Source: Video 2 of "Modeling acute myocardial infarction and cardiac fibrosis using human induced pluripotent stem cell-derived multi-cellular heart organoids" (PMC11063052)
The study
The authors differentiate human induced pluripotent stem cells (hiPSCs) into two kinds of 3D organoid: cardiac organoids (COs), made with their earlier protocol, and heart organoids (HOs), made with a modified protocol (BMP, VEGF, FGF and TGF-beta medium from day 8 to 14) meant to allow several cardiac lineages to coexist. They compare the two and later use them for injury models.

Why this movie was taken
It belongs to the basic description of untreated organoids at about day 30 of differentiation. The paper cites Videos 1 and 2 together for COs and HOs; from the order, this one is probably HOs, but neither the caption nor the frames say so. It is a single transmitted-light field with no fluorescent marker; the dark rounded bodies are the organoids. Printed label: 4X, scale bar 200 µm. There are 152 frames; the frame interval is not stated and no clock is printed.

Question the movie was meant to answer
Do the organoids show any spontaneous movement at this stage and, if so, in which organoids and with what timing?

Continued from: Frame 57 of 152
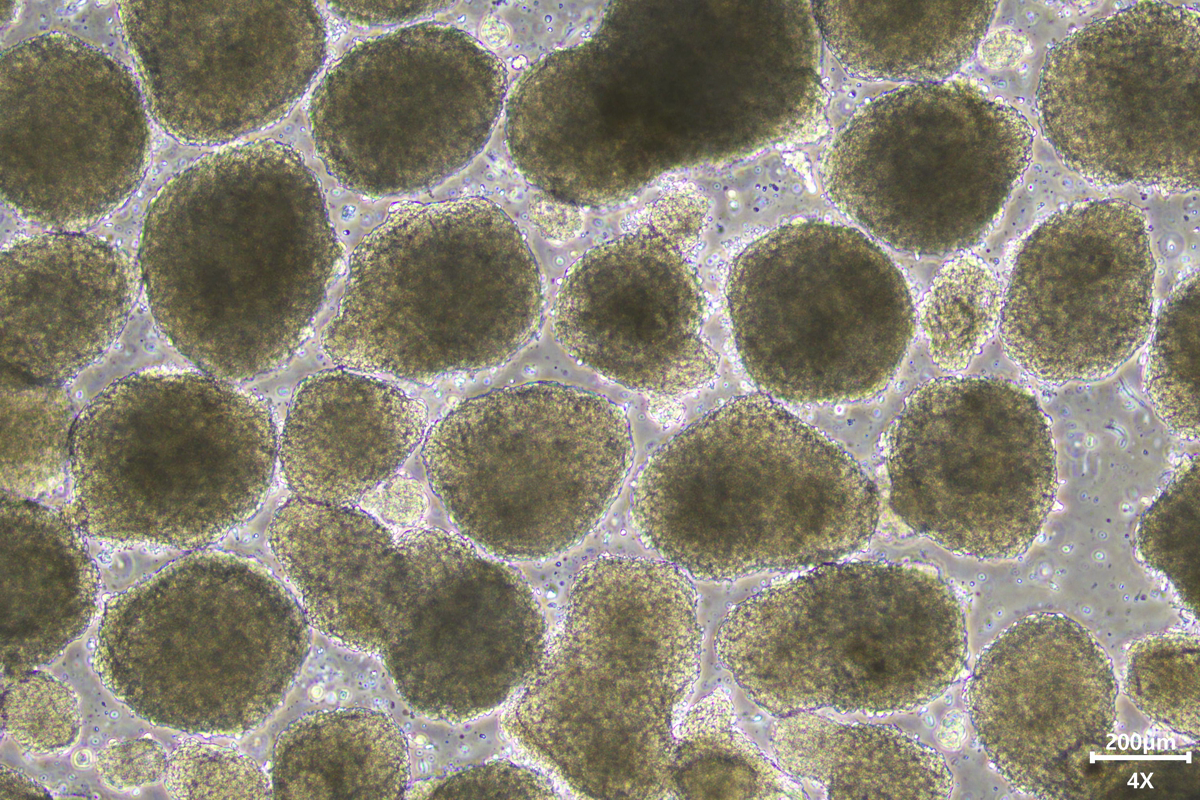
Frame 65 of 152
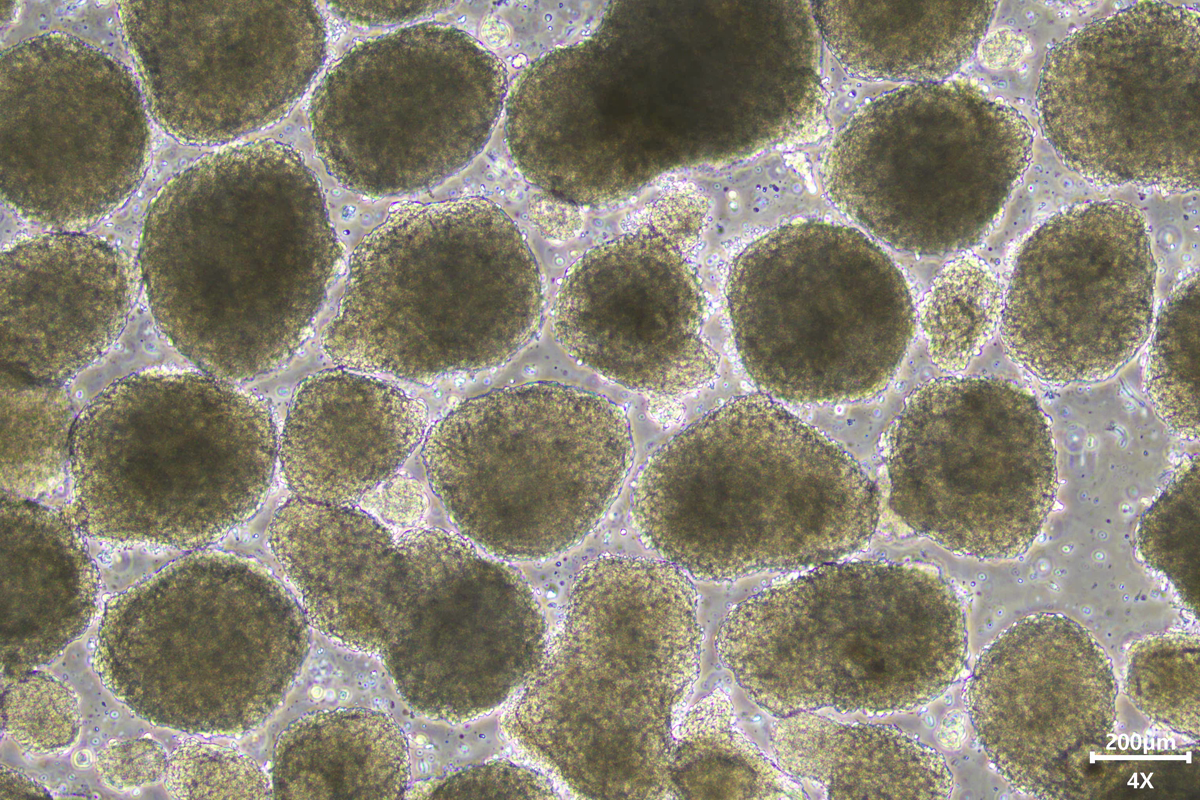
The organoid beside the small translucent aggregate contracts a second time, starting at frame 60. It again shifts 3 to 4 µm toward the open medium and is still held at frame 65. The aggregate follows by a little under 2 µm, as it did at frame 24, which fits dragging through contact. The neighbour cut off by the field edge does not join the onset, so the pull most likely comes from this organoid. The interval from its first beat is about 36 frames, compared with 39 for the fused tissue, so the two drift relative to each other instead of keeping a fixed phase.

The other active organoids are coming to rest. The oval organoid is back to its resting outline by about frame 62, and the edge-cut one next to the large ovoid tissue follows. The fused tissue is relaxed by about frame 63. The lower-left organoid has not fired again since frame 17.

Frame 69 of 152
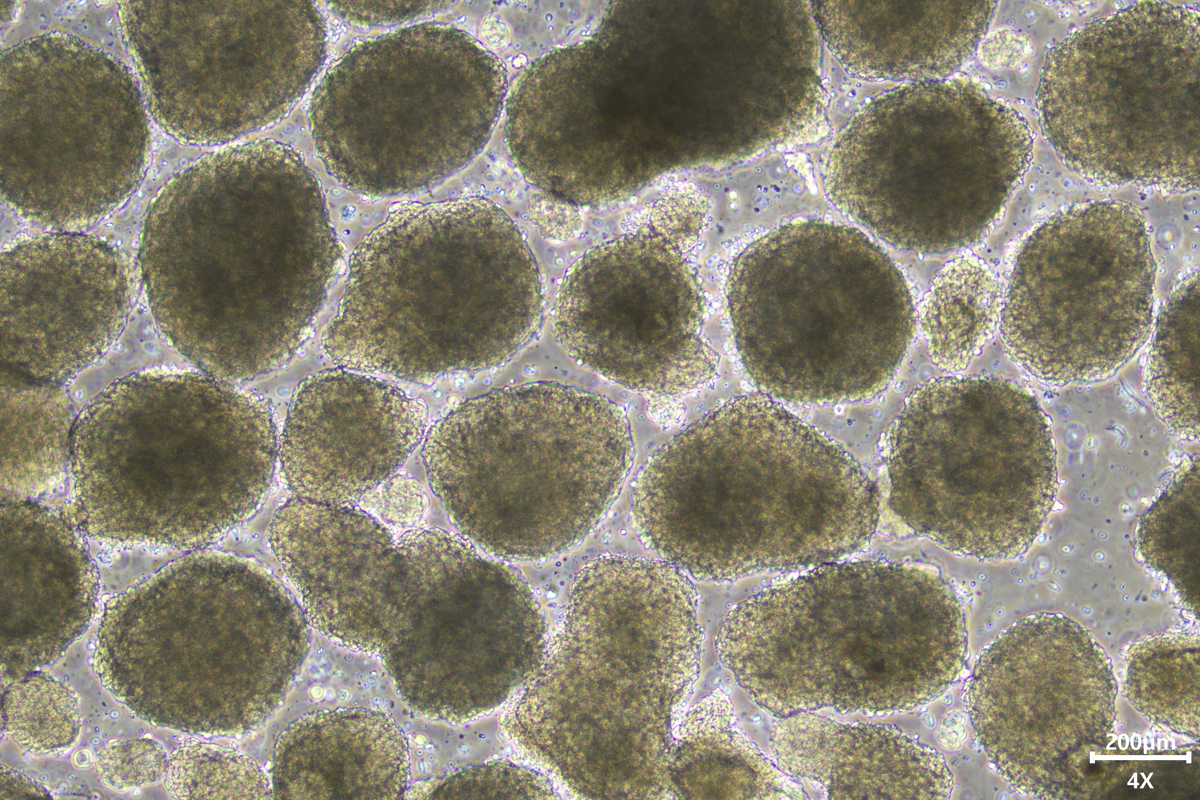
The organoid above the small translucent aggregate contracts again at frame 66. Its lower margin slides about 6 µm within two frames and its upper margin shifts with it, reproducing the pattern of frame 21 after 45 frames. The partly visible organoid above it is dragged once more by about 1 µm.

The organoid beside the aggregate starts to relax from about frame 67, after a hold of roughly seven frames, with the aggregate easing back alongside it. Its neighbour therefore fires just as it lets go, whereas at their first beats the order was reversed, three frames apart. That changing order shows these adjacent organoids have separate pacemakers with no visible coupling.

At frame 67 the organoids cut off by the field edge beside the lower-left organoid also pull, as they did near frame 31. The lower-left organoid's margin is tugged by about 1 µm, far less than its own 5 µm contraction at frame 17, so this is probably passive. The fused tissue is at rest.

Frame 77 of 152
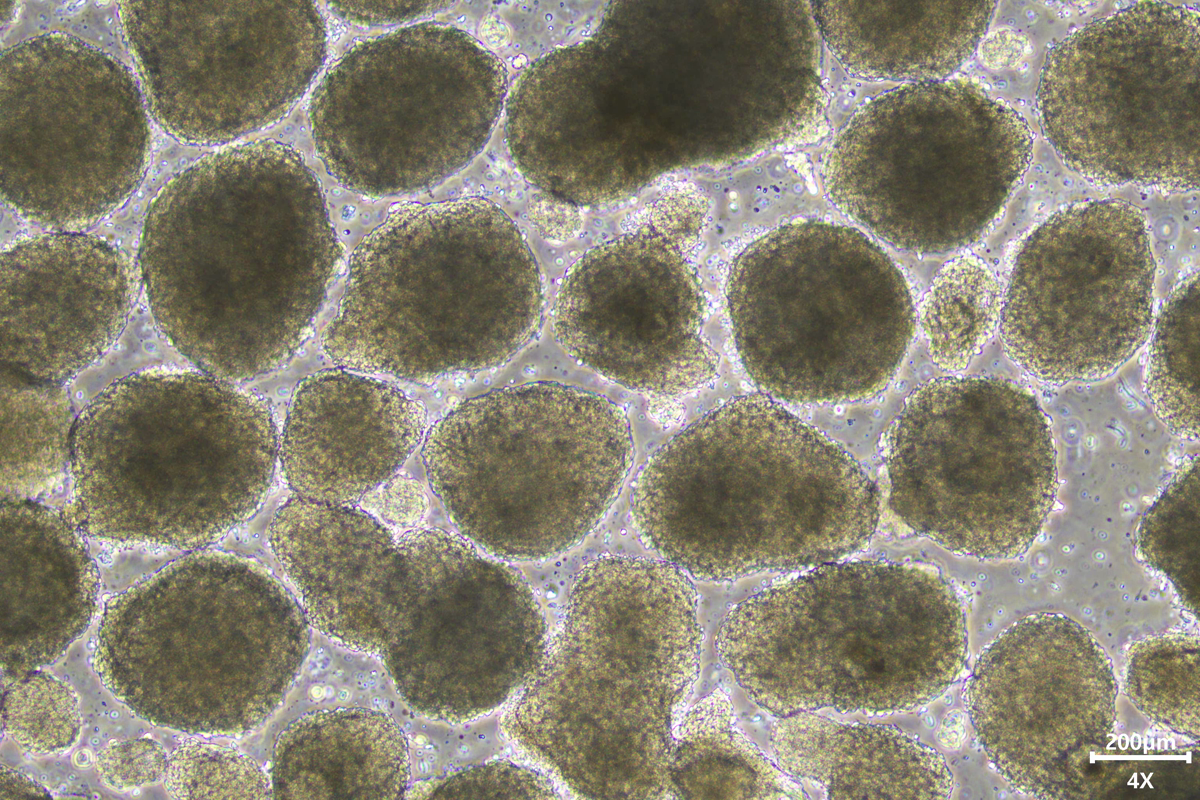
The small round organoid above the two-lobed one contracts again at frame 70, about 41 frames after its first beat, drawing its free margin roughly 3 µm inward and holding it there. The touching two-lobed organoid shifts by about 1 µm at the same time, as before. Repeated, small and locked to the neighbour's onset, that movement is most easily explained as a passive tug; electrical coupling would be expected to make the two-lobed tissue contract with its own force.

The edge-cut organoid at the lower end of the open medium pulls by about 2 µm at frames 71 to 72 and is returning by frame 77. The larger pale organoid it touches, which fired at frames 9 and 42, does not contract with it, so contact alone has not joined their rhythms.

The organoid above the small translucent aggregate stays contracted, slackening slowly, while the one beside the aggregate comes to rest. Near neighbours thus occupy opposite phases of the cycle.

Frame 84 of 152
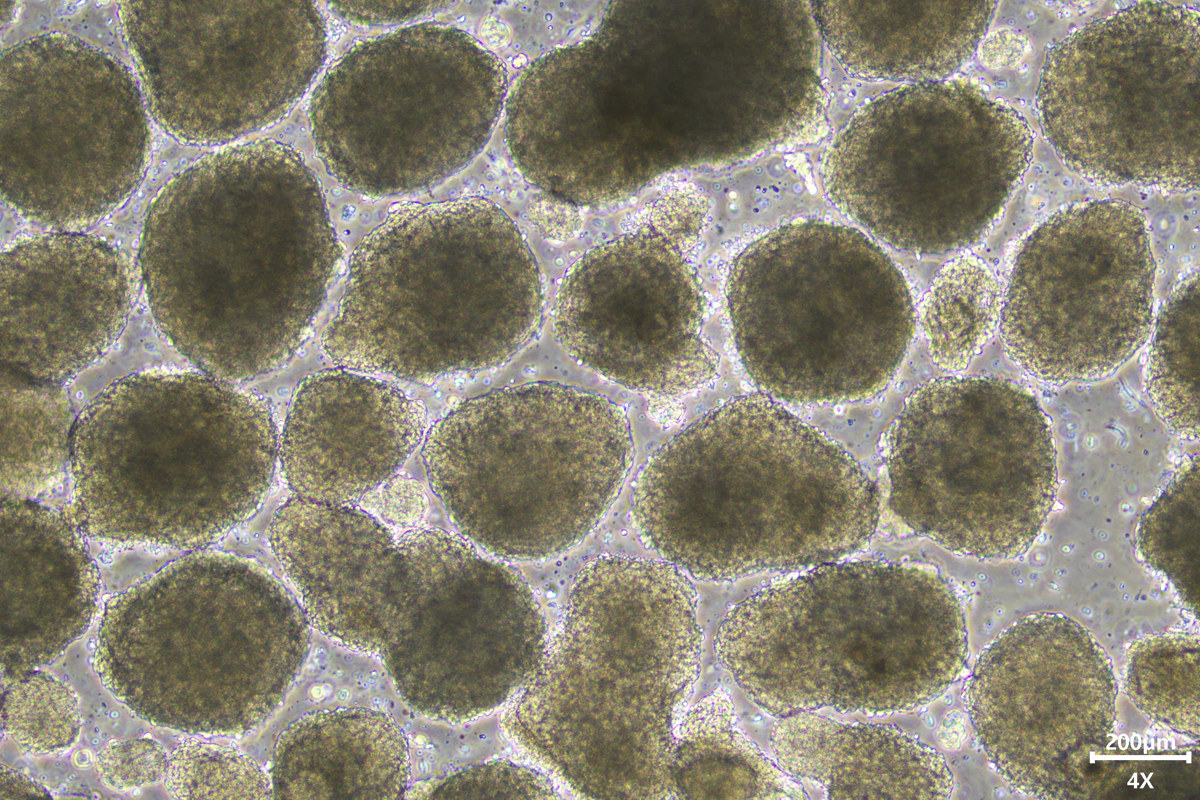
The organoid above the small translucent aggregate relaxes. After holding its second contraction since frame 66, its lower margin slides back several micrometres between about frames 80 and 84. The outward movement of that margin is therefore lengthening as the sarcomeres let go, and it completes most of a second pull, hold and release with nearly the same deformation as the first.

Two others fire. The waisted organoid next to the two-lobed one contracts at frame 80, about 36 frames after its second beat, together with the tissue touching it at the field edge, so the source within that pair is uncertain. The oval organoid below the pointed one fires at frame 83, about 32 frames after its last onset, again pushing its pale lobe outward.

The small round organoid above the two-lobed one begins to release at about frame 84. The aggregate's other neighbours and the lower-left organoid stay at rest.

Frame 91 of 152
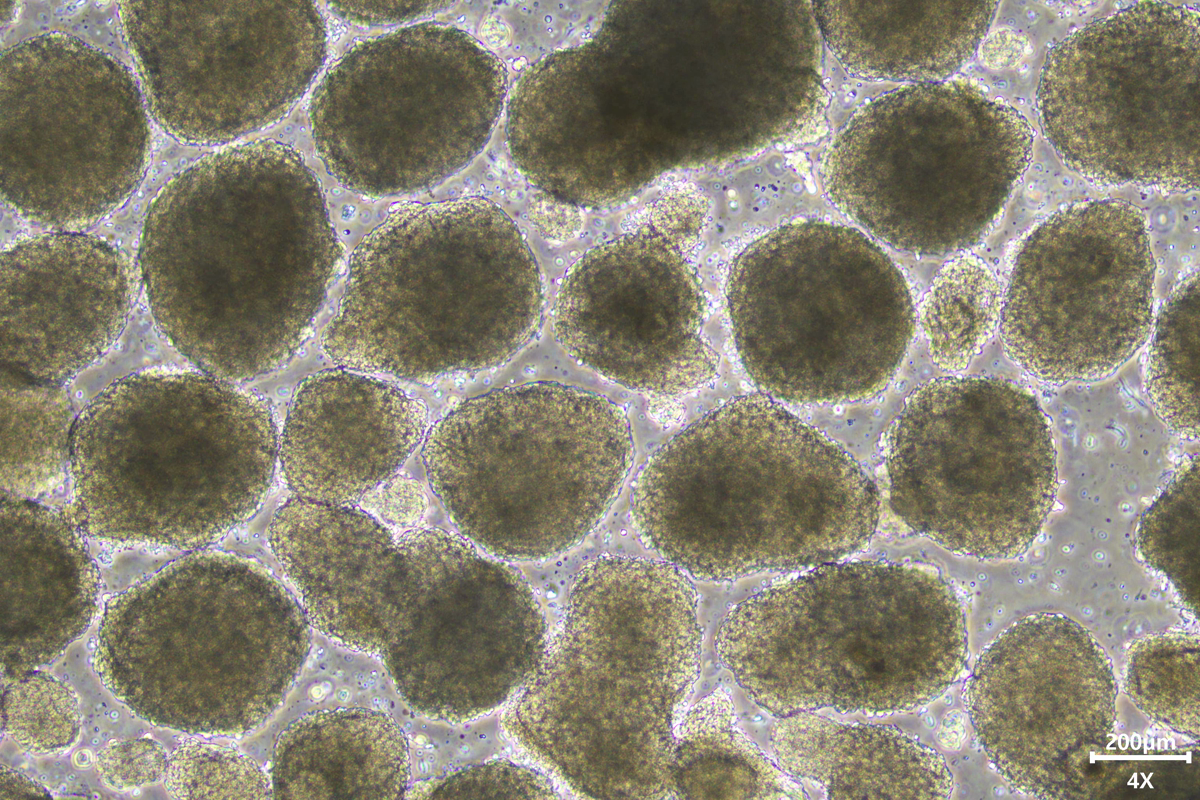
The large fused tissue contracts for a third time at frame 88. Its left lobe shifts 4 to 5 µm and holds through frame 91, with the opposite end moving the other way as at frames 8 and 47. Intervals of about 39 and 41 frames make this a fairly steady spontaneous rhythm, and a repeatable deformation suggests that excitation takes a similar path through the same muscle each time. The dark core cannot be followed, so where the beat begins remains unknown.

The waisted organoid holds its third contraction until about frame 89 and then starts to let go. The oval organoid below the pointed one is already recoiling after its brief beat at frame 83, and the small round one above the two-lobed organoid is nearly at rest by frame 90. The organoids above and beside the small translucent aggregate are both relaxed. None of these timings matches the fused tissue's onset, so there is no field-wide beat.

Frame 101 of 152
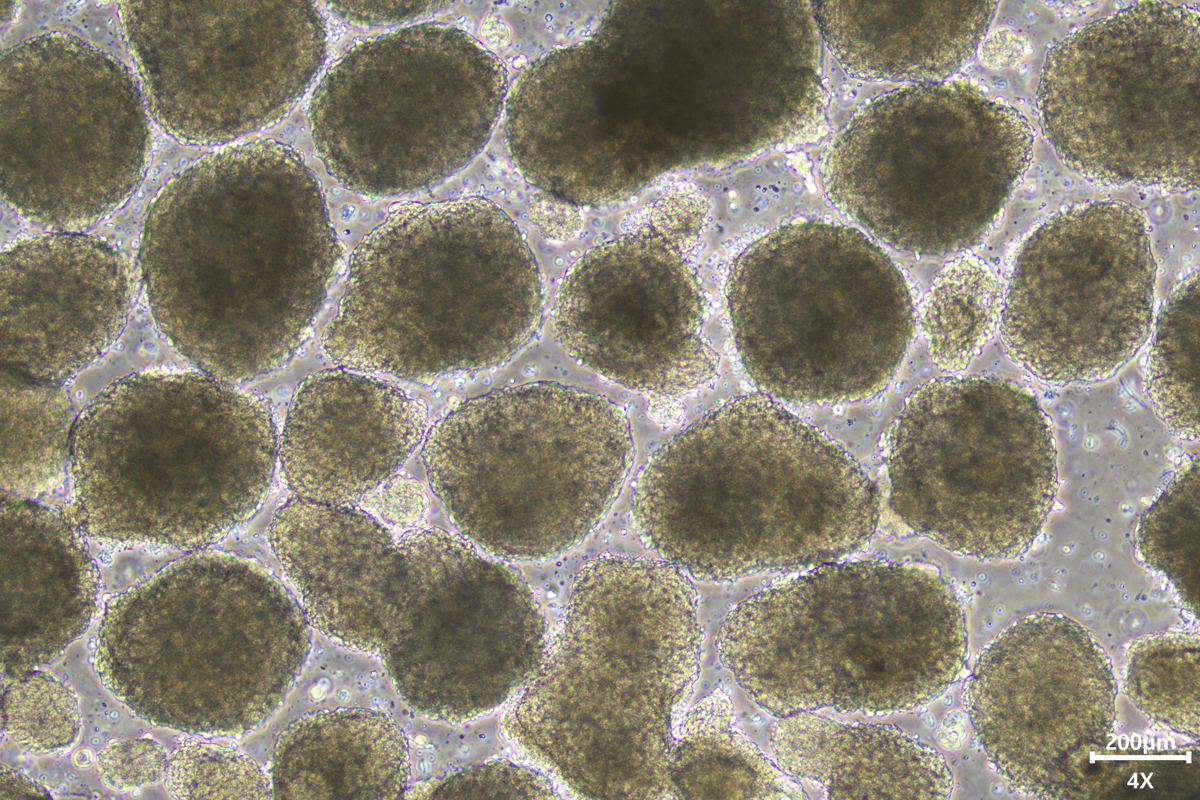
The organoid beside the small translucent aggregate contracts for a third time, starting at frame 99. By frame 101 it has moved about 3 µm toward the open medium and the aggregate has begun to follow, just as at frames 24 and 60. Intervals of about 36 and 39 frames, with the same deformation each time and full recoil between, establish spontaneous beating here; depolarisation and calcium-driven shortening are the likely cause. The neighbour cut off by the field edge does not start with it, so this organoid is the probable source of the force.

The fused tissue relaxes from about frame 97, completing its third cycle, and the waisted organoid has returned to rest. A speck floating in the open medium keeps drifting at a steady pace, so flow does not explain the sudden pulls.

The rhythms are similar in length but not shared: the fused tissue leads this organoid by 11 frames now, compared with 13 and 16 frames at the two earlier beats.

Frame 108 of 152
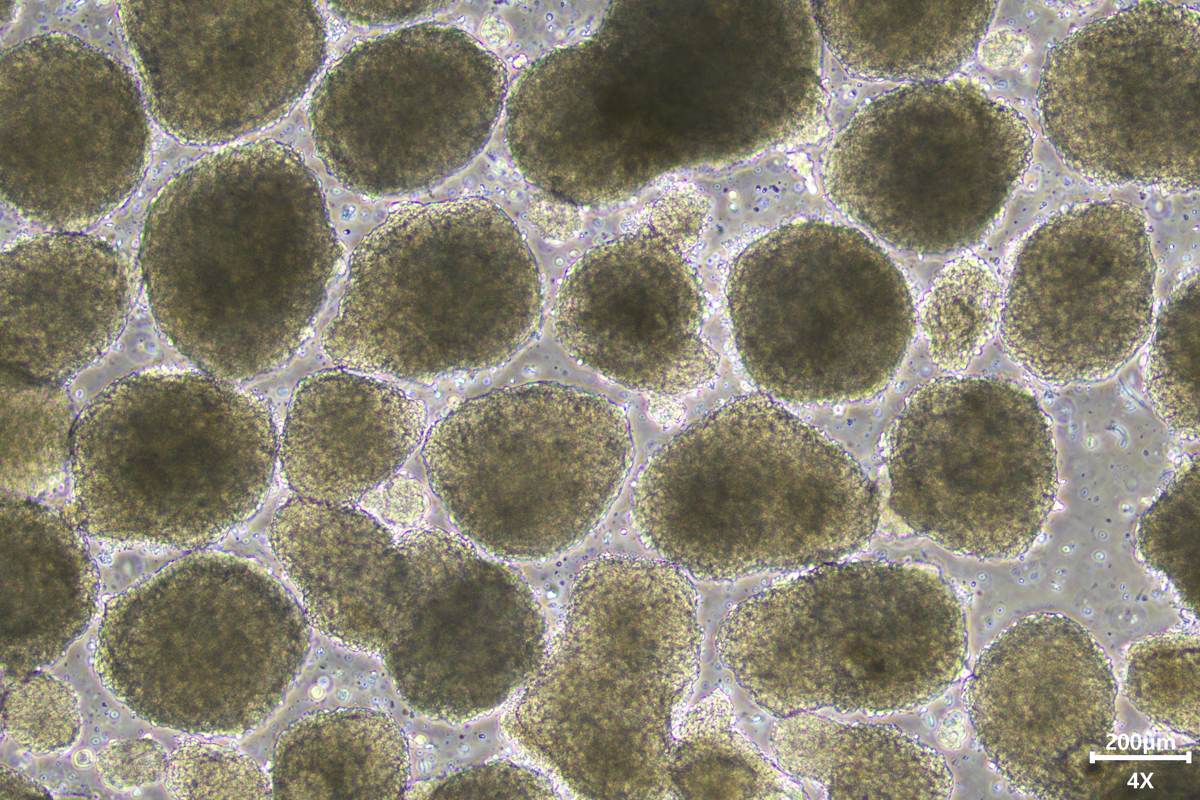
The organoid beside the small translucent aggregate is relaxing after its third beat. It holds until about frame 105 and by frame 108 is easing back toward its resting place, taking the aggregate with it. As in its earlier beats, the pull takes two or three frames and the release takes longer, the asymmetry expected when activation is rapid and calcium removal slower.

Two other organoids fire for the third time. The small round one above the two-lobed organoid contracts at frame 106, 36 frames after its second beat, and again tugs its neighbour by just under 1 µm. The organoid above the aggregate contracts at frames 107 to 108, 42 frames after its second. These two began eight frames apart in the first round, four in the second and about two now, so they are drifting in phase. Their near coincidence here is therefore not evidence of coupling.

The organoids cut off by the field edge beside the lower-left one also pull, at about frame 105, nudging its margin by about 1 µm. The fused tissue is at rest.

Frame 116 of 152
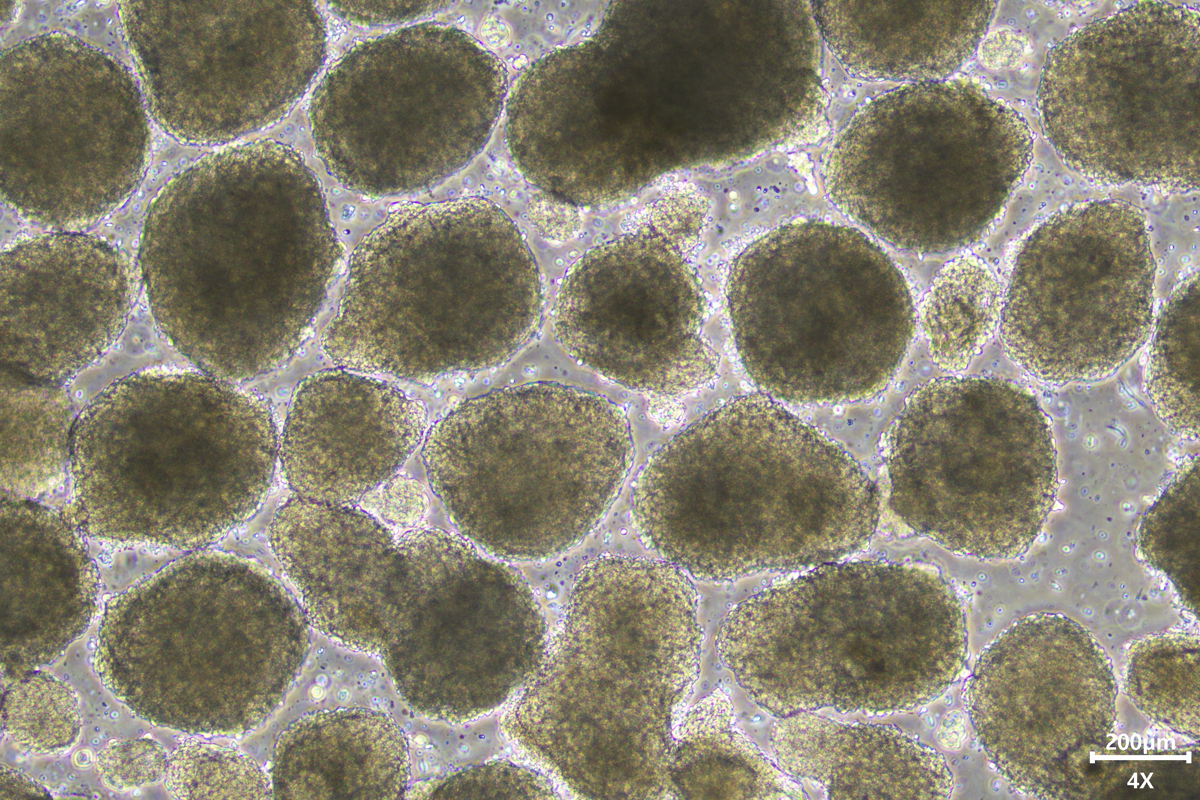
Two organoids are still held in contraction. The one above the small translucent aggregate has stayed short since frame 108, and the small round one above the two-lobed organoid since frame 106; both slacken slightly. Such long plateaus are distinct from the beat of the organoid beside the aggregate, which returns close to rest by frame 116 after holding only about seven frames. Repeated over three beats, the difference looks like a property of each tissue, perhaps reflecting action potential duration, calcium reuptake or the mix of cells.

The edge-cut organoid next to the one beside the aggregate makes its own small movement from about frame 109, roughly 1 µm. It lags its neighbour's third onset by ten frames, so the two are not firing together.

The waisted organoid, which fired at frames 10, 44 and 80, would have been due near frame 115 and stays at rest. Its pacemaker has paused or lengthened its interval, so regularity over three beats did not guarantee a fourth on time.

